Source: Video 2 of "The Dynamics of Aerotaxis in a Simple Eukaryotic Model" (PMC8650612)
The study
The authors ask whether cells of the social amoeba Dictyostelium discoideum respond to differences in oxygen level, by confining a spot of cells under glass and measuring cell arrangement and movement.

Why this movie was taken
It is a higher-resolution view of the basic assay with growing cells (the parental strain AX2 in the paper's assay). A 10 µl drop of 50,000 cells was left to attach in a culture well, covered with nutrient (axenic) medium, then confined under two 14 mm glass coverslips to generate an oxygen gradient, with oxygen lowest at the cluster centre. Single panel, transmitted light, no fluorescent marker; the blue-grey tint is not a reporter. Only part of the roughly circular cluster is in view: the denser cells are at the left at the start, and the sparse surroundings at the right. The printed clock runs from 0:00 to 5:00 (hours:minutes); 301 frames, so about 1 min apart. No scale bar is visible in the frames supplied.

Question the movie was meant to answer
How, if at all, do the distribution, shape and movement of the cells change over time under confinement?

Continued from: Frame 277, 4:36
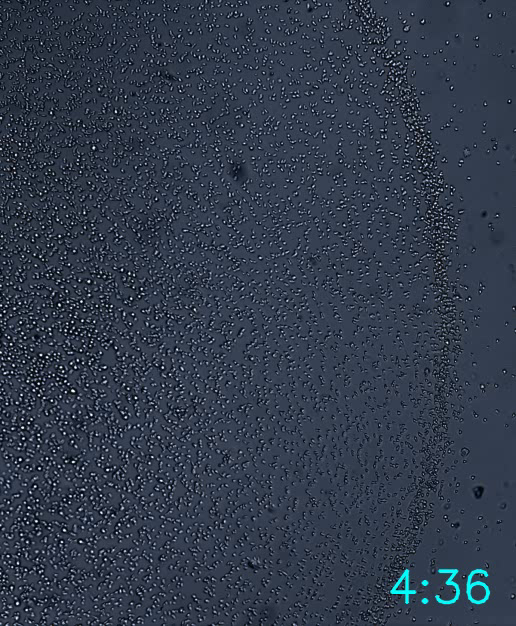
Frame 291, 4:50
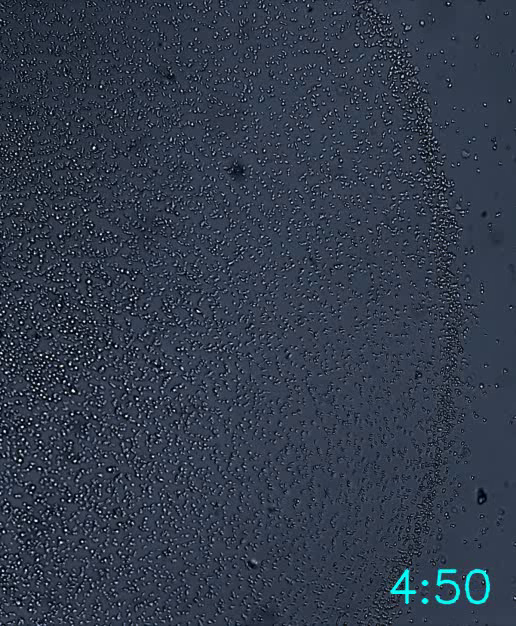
The amoebae keep the band travelling as confinement nears five hours. Over 14 minutes flanks and middle each move outward by about one cell diameter. The lower flank becomes somewhat narrower, with scattered cells lying close to its outer edge and loose rows, parallel to the front, behind it. Cells in the crest still drift outward, more slowly than the band, while those ahead show no net drift and those behind lag. The strip is therefore still exchanging members, overtaking cells ahead and shedding them behind. The upper flank is less compact than at 4:36, so its narrowing did not last. A balance between random turning, which spreads the band, and depletion-driven bias, which regathers it, would give such small fluctuations about a steady width.

Ahead, cells still share no heading. The large rounded cell loses its clear outline in place as small cells lie against it, through renewed flattening or simple contact. The debris turns and moves outward by at most about a cell diameter, still clear of the band.

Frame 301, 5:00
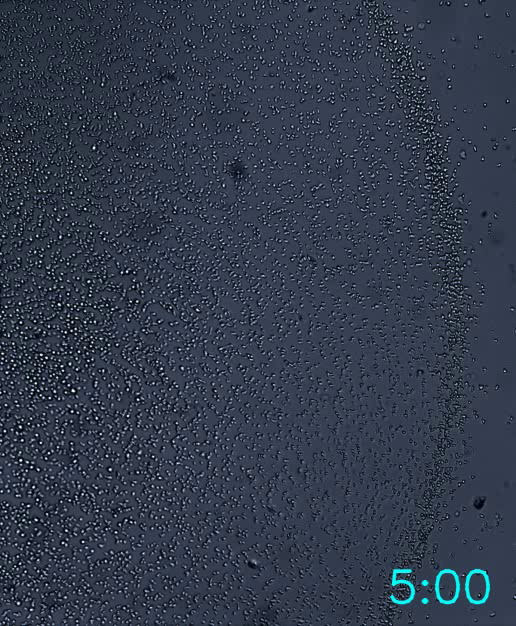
The amoebae end five hours of confinement with the band still travelling, though slowly. In 10 minutes flanks and middle move outward by a little under one cell diameter. The lower flank keeps its narrow width, with a few cells scattered just outside, while the upper flank broadens slightly. The band's average width has stayed near four cells for three hours, which fits continued renewal of an oxygen slope by the cells' own respiration.

Behind the band, cells remain spaced out, often elongated and more motile than those in the deep interior. The interior stays crowded with rounder, sluggish cells, so confinement has mobilised only part of the population. Ahead, small cells regroup without a shared heading, and the debris turns and shifts along the front, as local bumping might produce.

The movie thus shows sustained, collective outward spreading, with an outward bias of individual cells in and behind the band. It does not show that oxygen is the cue: that needs oxygen measurement or manipulation.

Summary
Dictyostelium amoebae crawl by pushing out actin-driven pseudopods and respire aerobically, so under glass a crowd probably consumes oxygen faster than diffusion restores it. For the first 25 minutes the cells left their clumps and evened out their spacing, with no shared heading. From about 0:25 to 0:46 cells in a belt inside the crowd began to drift outward, and some spread and elongated. By 1:01 they formed a faint, already travelling band, which by 2:00 was a dense, narrow front about four cells wide. It kept that width to 5:00 while steadily slowing, advancing equally at mid-arc and in both flanks. Behind it lay spaced cells; the deep interior stayed crowded, and scattered cells ahead showed no common drift. Undirected crawling would blur such a band, so its cells probably follow a gradient that they renew themselves: rear cells, in poorer oxygen, are biased outward, while leaders in richer oxygen lose that bias. Cells in the crest drift at roughly two-thirds of the band's speed and those behind more slowly still, so the band overtakes cells ahead and sheds others. Other work supports oxygen as the cue (PMC8378850), but a secreted repellent or depleted nutrient would look similar here.

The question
The movie answers most of this. Distribution is clear: a gradual fall in density (0:00) gives way to a faint band within the crowd (1:01), then to a sharp arc that travels outward (3:11, 4:00, 5:00) ahead of sparser, evenly spaced cells. Movement is clear too. The front passes a fixed body in the dish (3:48 to 4:36), and individual cells are biased outward in and behind the band, but not ahead of it or in the deep interior. Random motility also differs: cells behind the band wander about twice as far in a few minutes as those ahead, and more than twice as far as interior cells. Shape is partly answered: cells behind the band become more elongated while interior cells stay rounder, but resolution limits this. Oxygen is neither measured nor altered, so the cue remains untested.

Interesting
First, the front slows throughout, from about fifteen cell diameters per hour between 1:01 and 2:00 to eight, six and four in the following hours. The drift of its cells weakens with it. In other work such rings reach a constant speed once they have passed through the initial spot (PMC8378850), so this may be a transitory phase; a shallower oxygen slope or recruitment are alternatives. I am sure of the slowing, not the cause. Vary cell number and coverslip size while imaging an oxygen sensor.

Second, the interior stays crowded, round and sluggish, although low oxygen makes Dictyostelium more motile in other work (PMC8378850). Interior cells may be too starved of oxygen to crawl, simply hindered by crowding, or poorly attached. Confidence is high for the pattern, low for the cause. Lift the glass or use gas-permeable covers and see whether they speed up.

Third, a bright, rounded cell outside the cluster splits into four or more small cells (0:48 to 0:54), while other large cells round up and flatten repeatedly almost in place. Multinucleate amoebae would explain both, but nuclei are not visible. I am fairly sure of the split and the reshaping, unsure of their basis. Image nuclear and myosin II reporters, with adhesion contrast.

